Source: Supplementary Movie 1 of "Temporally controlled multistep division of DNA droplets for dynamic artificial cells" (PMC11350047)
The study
The authors build cell-free droplets from Y-shaped DNA nanostructures as model artificial cells, and test whether chemical reactions can set the timing of droplet behaviour. Two nanostructures, YA and YB, do not bind each other directly; they are held together in one droplet by two DNA linkers (90% ordinary, 10% a second type). Single-stranded DNA triggers can cut each linker. Triggers for the second linker are added bound to inhibitor RNAs, which RNase H degrades.

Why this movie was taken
It is one of a set varying RNase H or inhibitor RNA. Here RNase H is 0.0125 U/µL, the lowest of three doses, and total inhibitor RNA is 1.5 times its trigger. Green is YA (6-FAM); blue is YB (Alexa Fluor 405). Single-panel confocal view at 60 °C, after the trigger mixture was added. The printed clock runs from 00:03:43 to 01:40:27 (h:min:s), about 53 s per frame if evenly spaced; its zero point is not stated. Scale bar 20 µm.

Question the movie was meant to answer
How do the droplets and the distribution of the two DNA components within them change over time under this condition, if at all, and when?

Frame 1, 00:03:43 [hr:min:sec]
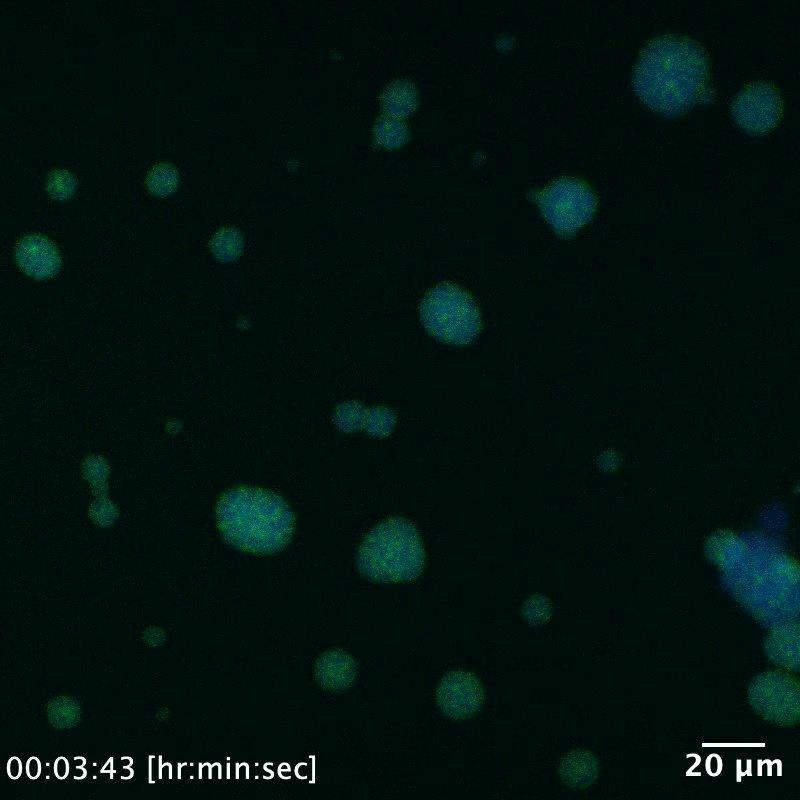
These droplets are condensed networks of two Y-shaped DNA nanostructures, YA and YB. Each Y presumably pairs with its own kind through sticky ends that open and re-form at 60 °C, making a liquid. Since YA and YB do not bind each other, only the linkers keep them mixed; losing enough linkers should let them demix. Triggers for the ordinary linker appear free to act early, whereas those for the 10% second linker are masked by RNA. RNase H cuts RNA only when it is paired with DNA, so excess inhibitor can re-mask released triggers until it too is consumed. With the lowest enzyme dose, the experiment asks how long the remaining linker can hold the mixture together.

For now the linkers are still holding: YA and YB signals overlap throughout most droplets, from a few to about 25 µm across, with no separate YA and YB domains, only fine grain that is probably largely detector noise. Touching pairs, necked dumbbells and droplets with small bulges suggest fusion or incomplete rounding, though one frame cannot show which. The exception is a large irregular cluster at the field edge, richer in YB, with a dim YB-dominated body beside it; this may be uneven assembly or early local separation.

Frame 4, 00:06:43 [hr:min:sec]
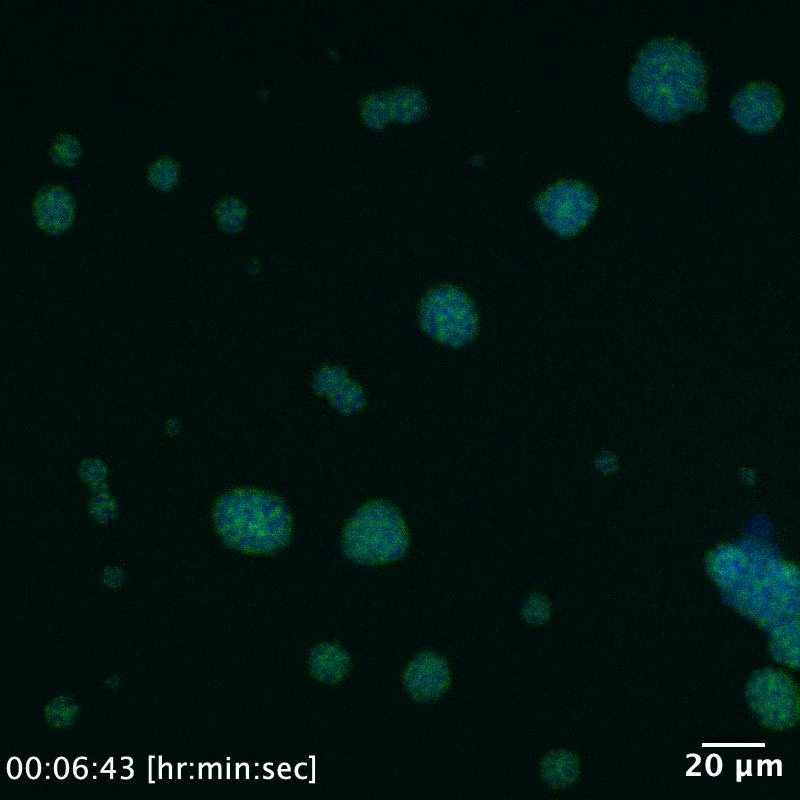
YA and YB are beginning to demix inside the droplets while the droplets stay whole. Over three minutes the fine grain coarsens into interlaced YA-rich and YB-rich patches about 1–3 µm across, clearest in the larger droplets but also visible in smaller ones. Patches arising throughout many droplets at about the same time resemble spinodal-type separation, in which a mixture becomes unstable everywhere at once. Probably the unmasked triggers have cut much of the ordinary linker, so like-with-like pairing now outweighs the remaining cross-links. The masked second linker may still be tying the domains together, though linker state is not imaged. Some of the grain I called detector noise may have been the start of this.

The droplets also behave as slow, viscous liquids: necks broaden in two touching pairs, and one droplet draws in its pointed bulges, as surface tension would do. A third, thin-necked pair barely changes.

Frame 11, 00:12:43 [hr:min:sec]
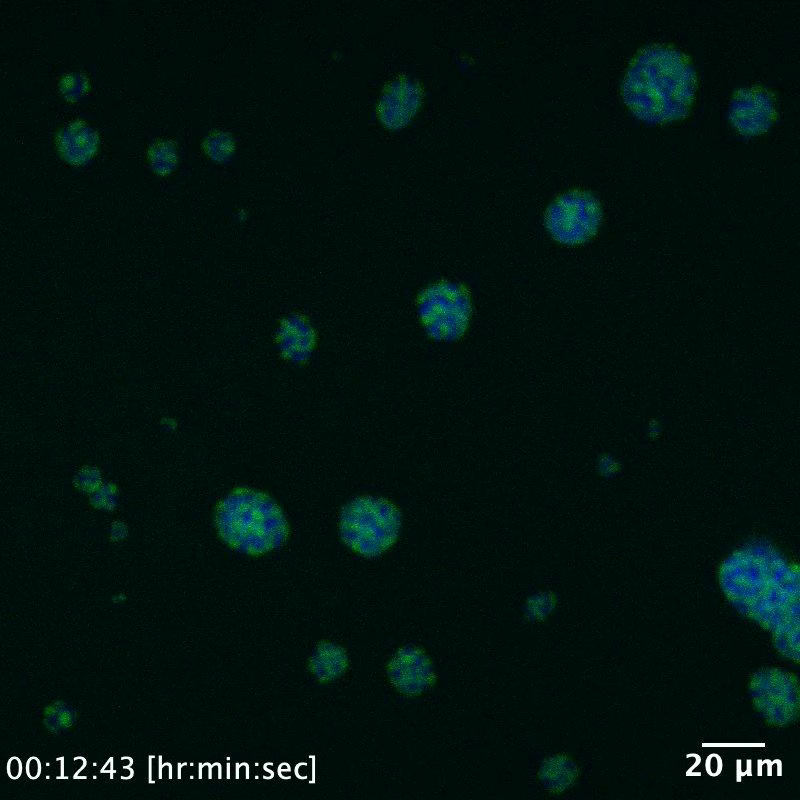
Demixing has moved from onset to coarsening: YA and YB now occupy distinct, interlocking domains, mostly about 2–4 µm wide, inside every well-resolved droplet. The change is gradual, with contrast sharpening steadily as neighbouring patches appear to merge, which lowers the YA–YB interfacial area. The smallest droplets have room for only a few patches each. No droplet visibly splits into pure YA and YB bodies, so the two phases still adhere. The remaining second linkers, with their triggers still masked, probably bridge the domain boundaries, and may act like a surfactant that slows coarsening. High viscosity alone could also slow it.

The whole droplets keep flowing: one necked pair rounds into a single droplet, another becomes an oval, and the pointed droplet is now circular. The thin-necked pair draws closer but stays two-lobed. Several outlines turn knobbly as patches meet the surface, probably because YA–YB adhesion has weakened enough for domains to bulge outward. The dim YB-dominated body has shrunk to a faint fringe, either merging with the cluster or leaving focus.

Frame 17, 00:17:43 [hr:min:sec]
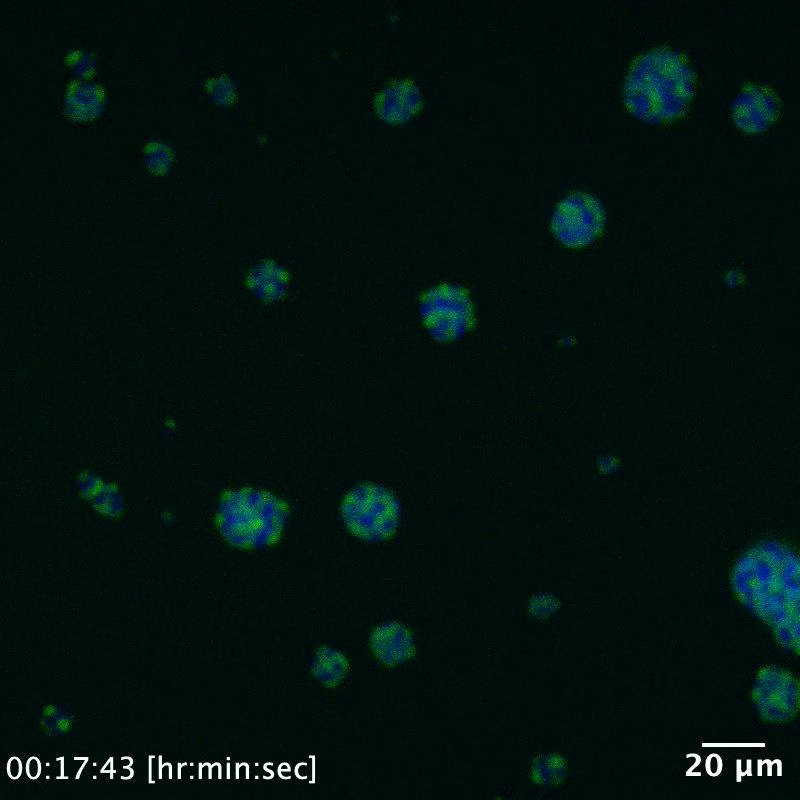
The YA and YB phases keep coarsening, but slowly: over five minutes the patches widen only modestly, to roughly 3–5 µm, and every resolved droplet still holds both. Partial demixing has therefore not become separation. This fits second linkers staying intact while their triggers remain masked, although high viscosity could give the same slow pace.

YA domains now stand out as rounded beads along many droplet edges, with YB filling much of the space between and inside them. The smallest droplets are reduced to a few YA lobes around YB. YA may have the lower surface tension against buffer, though a slight focus offset between channels could exaggerate the YA rim. The bulging fits weakened YA–YB adhesion.

Whole droplets remain adhesive and fluid. A small droplet drifts into the thin-necked pair and appears to join its lower lobe, two others come into contact, and the oval droplet rounds up. The cluster's outline smooths as its YB fringe disappears.

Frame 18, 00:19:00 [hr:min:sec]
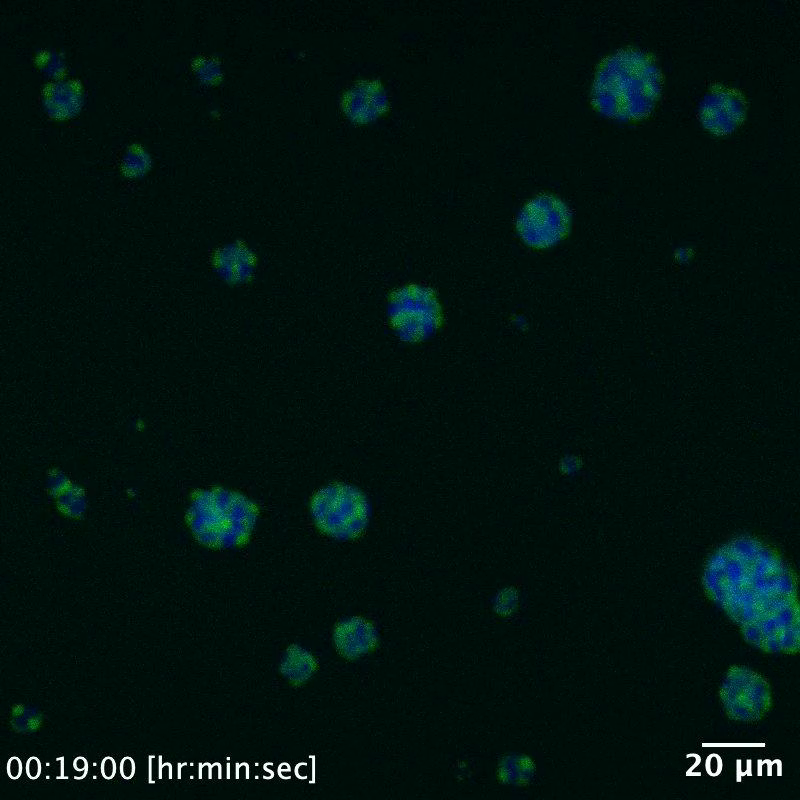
The YA and YB network stays demixed but connected, with little real change in about 77 s. Most droplets shift together by roughly 10 µm, which is stage or sample drift rather than droplet behaviour; some of the smallest travel further, as light bodies carried by flow or diffusion could.

The domain pattern rides along with each droplet. The mid-field droplet keeps the same YB band between YA stripes, and its neighbours keep recognisable patches and YA beads at their rims. Domains this size therefore rearrange over minutes, not seconds, which fits a viscous DNA liquid whose YA and YB phases are probably still bridged by second linkers. Touching small droplets also keep their lobes.

The drift brings more of the large edge cluster into view, showing an elongated, waisted body with the same interlocking YA and YB patches throughout. It is therefore demixing internally like the others, while fusing or rounding more slowly, as its size would predict.

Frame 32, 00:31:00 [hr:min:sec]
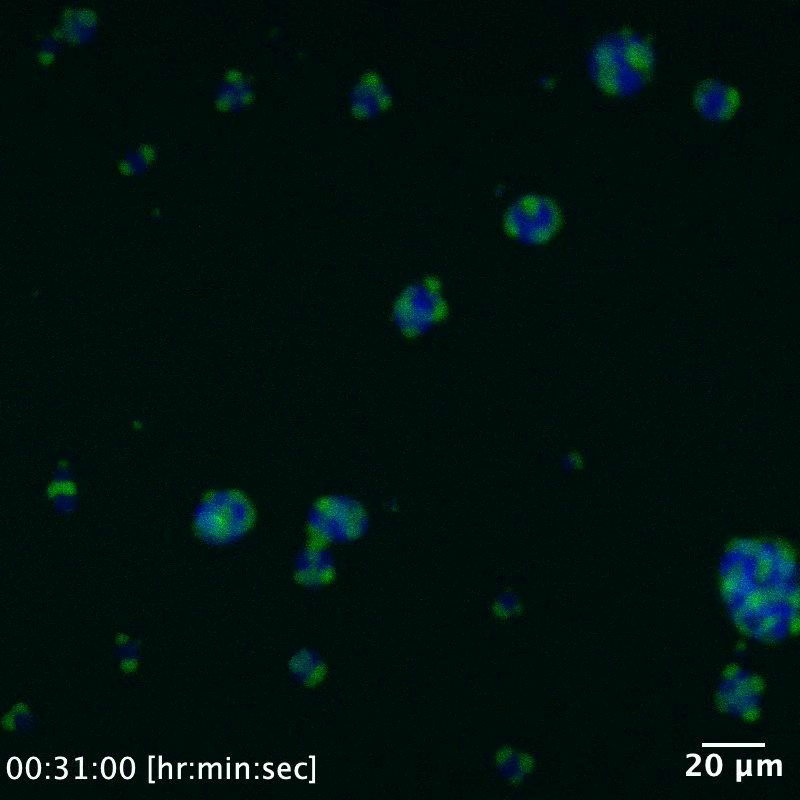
YA and YB are still demixing without coming apart: the interlocking network is breaking into a few large domains per droplet. Over 12 minutes patches widen gradually to roughly 5–8 µm. The largest droplets keep several, while many small ones become a YB core with two to four YA lobes, or short alternating chains, having fewer domains to merge.

YA lobes now protrude further, with clefts between them. This suggests that the YA–YB boundary is becoming costlier relative to the buffer surface, as expected if bridging linkers are being lost. Slow unmasking of second-linker triggers could contribute, but continued relaxation after ordinary-linker cutting could look similar. Every clearly resolved multi-lobed droplet stays joined, so some adhesion persists.

One droplet drifts against a larger neighbour and joins it through a YA neck, consistent with YA pairing with YA. The visible part of the edge cluster loses its waist and becomes more compact, so even this large body still flows.

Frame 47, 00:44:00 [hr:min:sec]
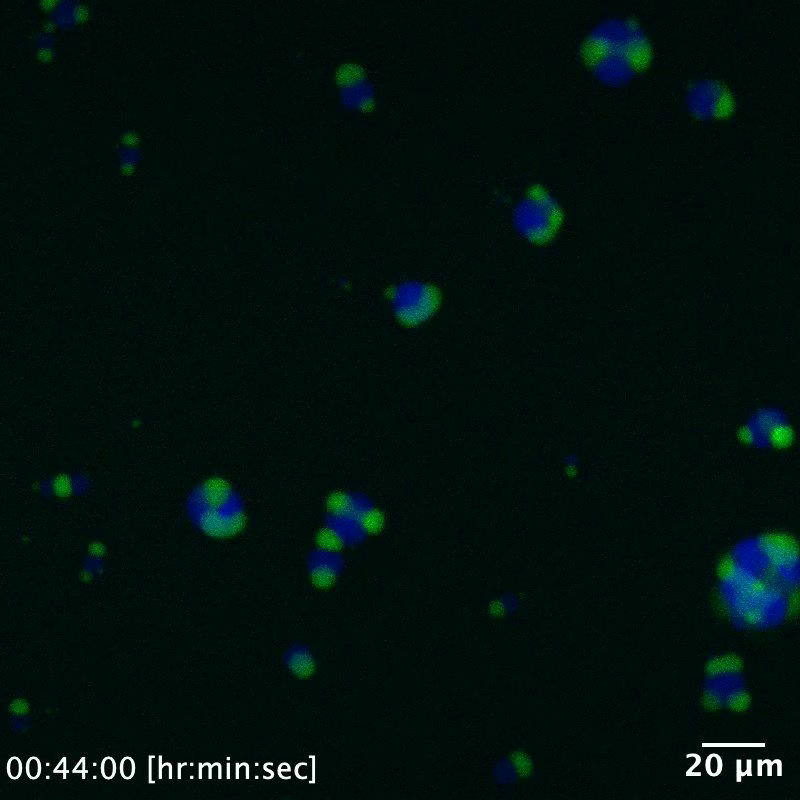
The droplets are moving from a coarse network toward Janus-like bodies, with YA and YB each gathered into a few rounded compartments that still adhere. In the large droplet, several patches resolve into two YA and two YB quadrants. Some smaller droplets are now a single YA cap on a YB body, and others are bead chains. The YA neck from the earlier joining rounds into a bead between two YB bodies. Near the edge cluster, a droplet's upper YA lobes merge into one cap across YB.

Domains reach roughly 8–13 µm in the largest bodies, growing somewhat faster than before. With deepening clefts and near-spherical lobes, this favours weakening YA–YB adhesion, probably as RNase H gradually unmasks second-linker triggers. Slow viscous relaxation remains an alternative. Overlapping signal in the cluster may be domains stacked in depth rather than remixing.

The smallest pairs now meet only narrowly, but I see no clear complete separation. A multi-lobed droplet drifts in above the cluster.

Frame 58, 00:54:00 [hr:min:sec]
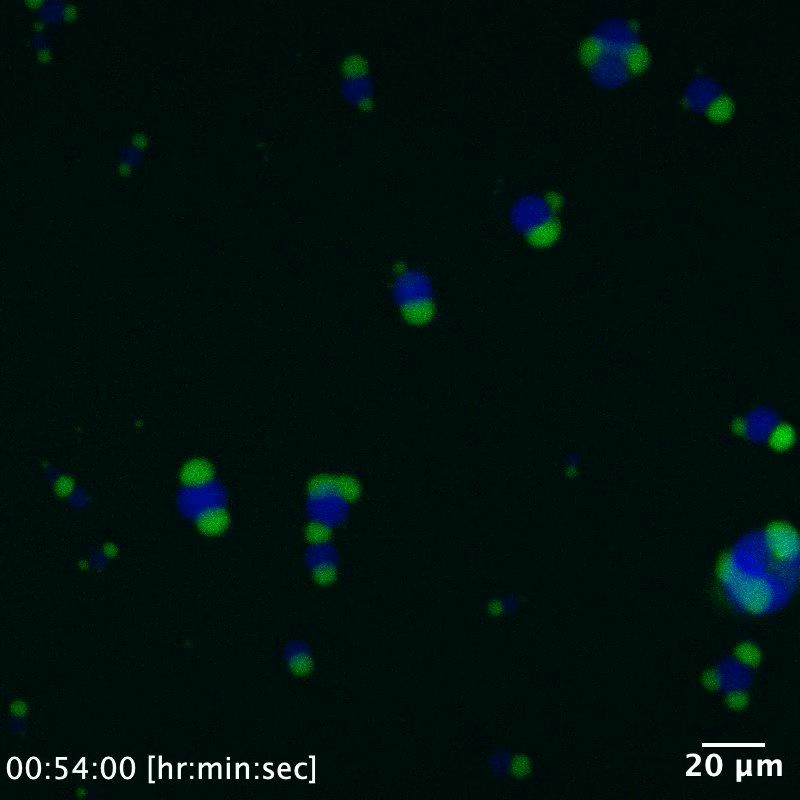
YA and YB now behave as liquids losing their grip on each other: broad YA caps draw back from YB and round into beads. In the left mid-field droplet, the two YB lobes join by about 00:50 into one core, leaving YA at opposite poles; those caps then become nearly spherical. The central droplet's spread YA cap contracts to a bead, although rotation also changes our view of it. A neighbour's YA crescent resolves into a large and a small bead.

Coarsening alone should not shrink contact angles this consistently, so loss of second-linker bridges is now the better explanation, probably through slow RNase H unmasking of triggers. Like-with-like fusion continues: the chain's upper YA lobes draw together, and the edge cluster has fewer, larger domains.

The largest bodies lag, as their longer flow distances predict. Several small pairs meet almost at a point, but none clearly separates, so residual adhesion remains.

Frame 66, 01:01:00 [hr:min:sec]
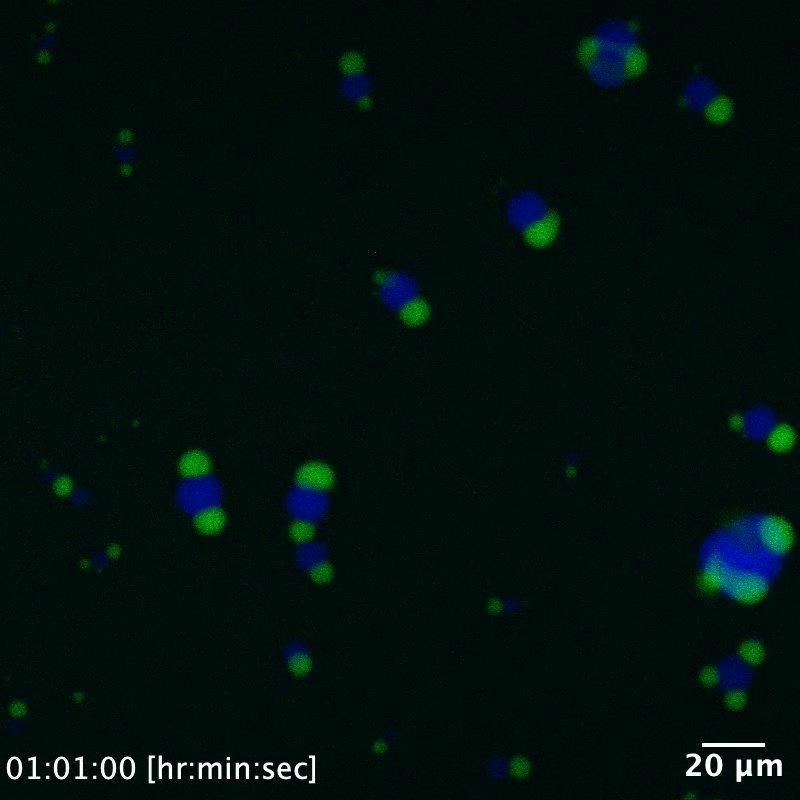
YA and YB are doing two things at once: each fuses with its own kind while their mutual contact keeps shrinking. The chain's two upper YA lobes merge over several minutes into one rounded cap on YB. In the droplet above the central one, the small YA bead is absorbed into its larger neighbour, leaving a two-part Janus body, although rotation may help hide a remnant. Both mergers lower the YA surface area without needing linkers, since like-with-like pairing is intact.

The left mid-field droplet tests adhesion better: its YA caps protrude further from opposite ends of an unchanged YB core, so the loss is not just coarsening. This fits continued removal of second linkers, probably still limited by slow RNA degradation.

The edge cluster turns and moves further into view, its YA and YB domains still broadly joined. Small chains swivel but stay linked. Two small bodies drift in from the lower edge, each a YA bead with a dim YB partner at its side, so these too are joined pairs rather than released beads.

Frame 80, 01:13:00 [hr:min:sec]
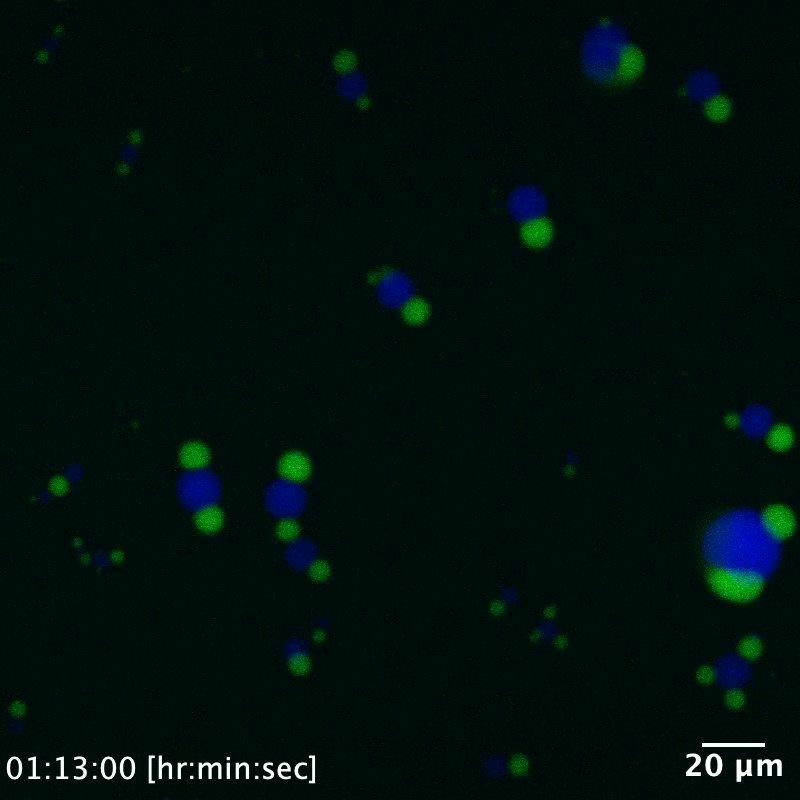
Surface tension now finishes what the largest bodies had been lagging on, while YA–YB contact keeps weakening everywhere and the smallest contact gives way. In the edge cluster, YB rounds into one smooth sphere and the lower YA domains join by about 01:09 into a single cap, with a separate YA bead beside it. The earlier mixed signal there largely disappears, supporting stacked domains rather than remixing. In the top droplet, the two YB lobes become one body and the left YA lobe vanishes from view; it may have merged with YA underneath or rotated out of focus.

Adhesion falls further: the chain's new YA cap and the central-upper Janus droplet's YA cap contract from broad contacts to near-spheres on narrower ones, both staying attached. On the droplet beside the top one, a tiny YA bead that had sat against YB for many minutes is about 5 µm clear of it at 01:06 and gone from view a minute later. This is probably the first release, although only one frame catches the bead free. It points to continued loss of second-linker bridges, probably paced by slow RNA degradation. Other resolved contacts hold: even small multi-part bodies drift and turn as units, so a minority of intact bridges may suffice for them.

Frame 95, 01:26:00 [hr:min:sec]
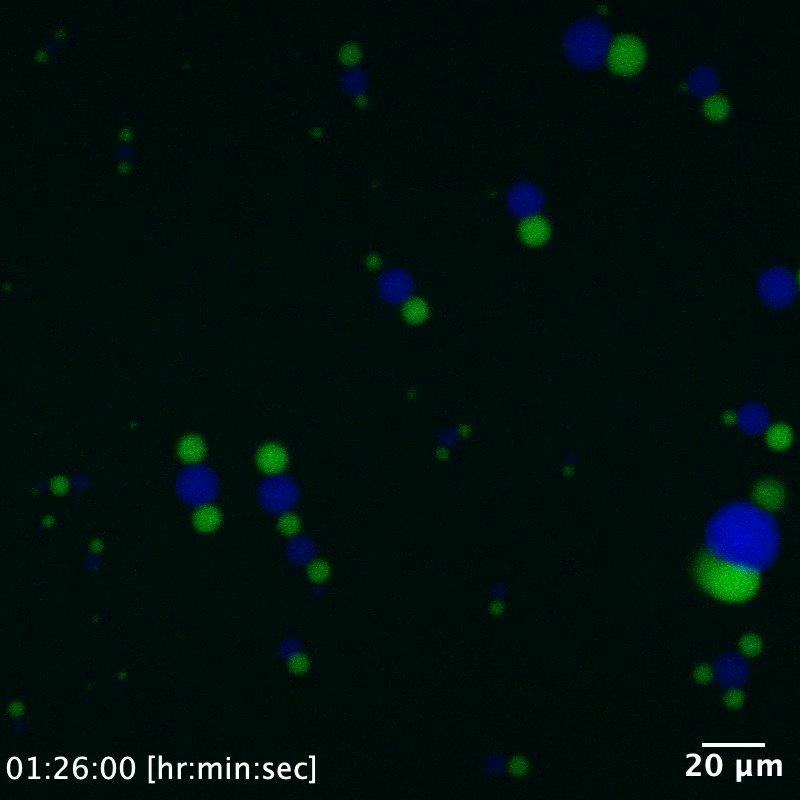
YA and YB are letting go at their smallest contacts, while most larger contacts shrink to near-points. Three releases fall within a few minutes. In a small YA–YB–YA body at the left, a visiting pair's YA fuses with one YA bead; the merged bead edges away from the middle YB at about 01:20 and lies far from it by 01:22. In the central droplet, the small YA lobes beside YB resolve into one bead, which jumps off between 01:22 and 01:23 and leaves a gap of several micrometres. A drifting body of three YA beads around YB loses its smallest bead by 01:24. Bridges outside the focal plane cannot be excluded, but repeated openings make true detachment likely. Further lone YA beads appear whose origin is not seen.

The top droplet, so broadly overlapped before, becomes two nearly tangent spheres by about 01:22, its larger YA suggesting that the YA missing earlier lay underneath. All this fits further loss of second linkers, probably as RNase H slowly frees their triggers.

YA self-pairing remains intact. Another drifting pair's YA merges with the chain's terminal YA by about 01:19, its tiny YB staying attached, so some adhesion survives. The large edge body still lags: its lower YA keeps a broad YB contact, while its other bead meets YB more narrowly.

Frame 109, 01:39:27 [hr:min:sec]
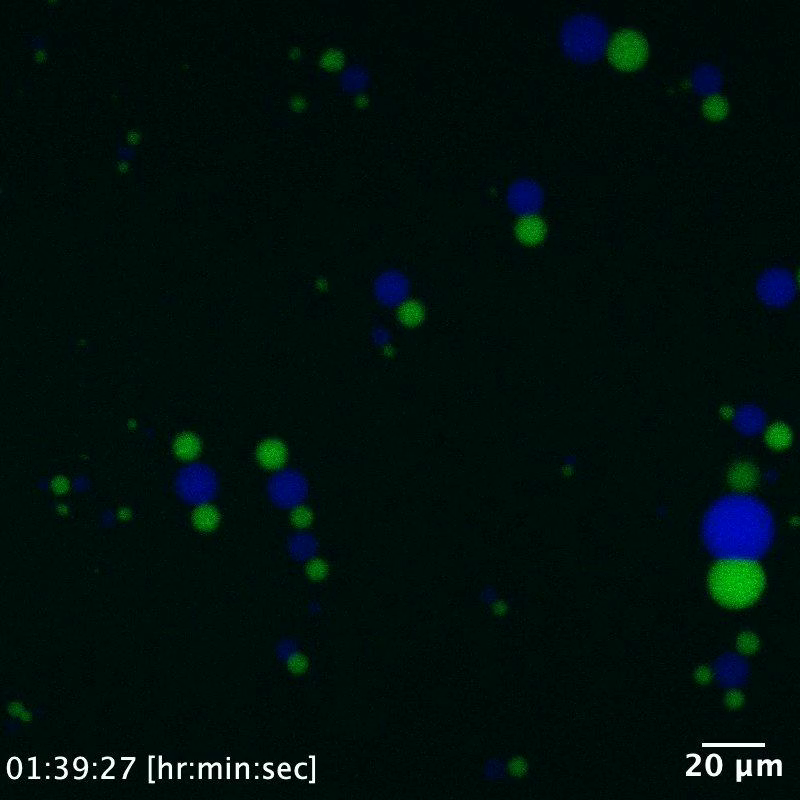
YA and YB keep letting go contact by contact, the small ones first. The central droplet's freed YA bead lingers beside its YB at about 01:28, then drifts tens of micrometres away. The small drifting body, already down to two YA beads, loses another by about 01:32. Above the large edge body, a small YA bead comes off its YB at about 01:34, wanders some 6 µm clear, and is touching again by 01:39. The chain's tiny terminal YB, attached before, now sits across a clear gap. Small contacts should hold few bridges, so thermal motion can break them once enough second linkers are cut, and a contact that opens and closes must be close to that limit.

The large edge body catches up: its lower YA rounds from a broad cap to a nearly complete sphere on a shorter, flat contact. Its upper YA bead and lower YA swing the same way by about 20°, so the body is mostly turning as a unit rather than letting YA slide over YB.

Most larger pairs still touch near a point and stay together. Second linkers whose triggers are still being unmasked could hold them, but bodies this large would drift apart slowly even without bridges, so touching alone does not prove adhesion.

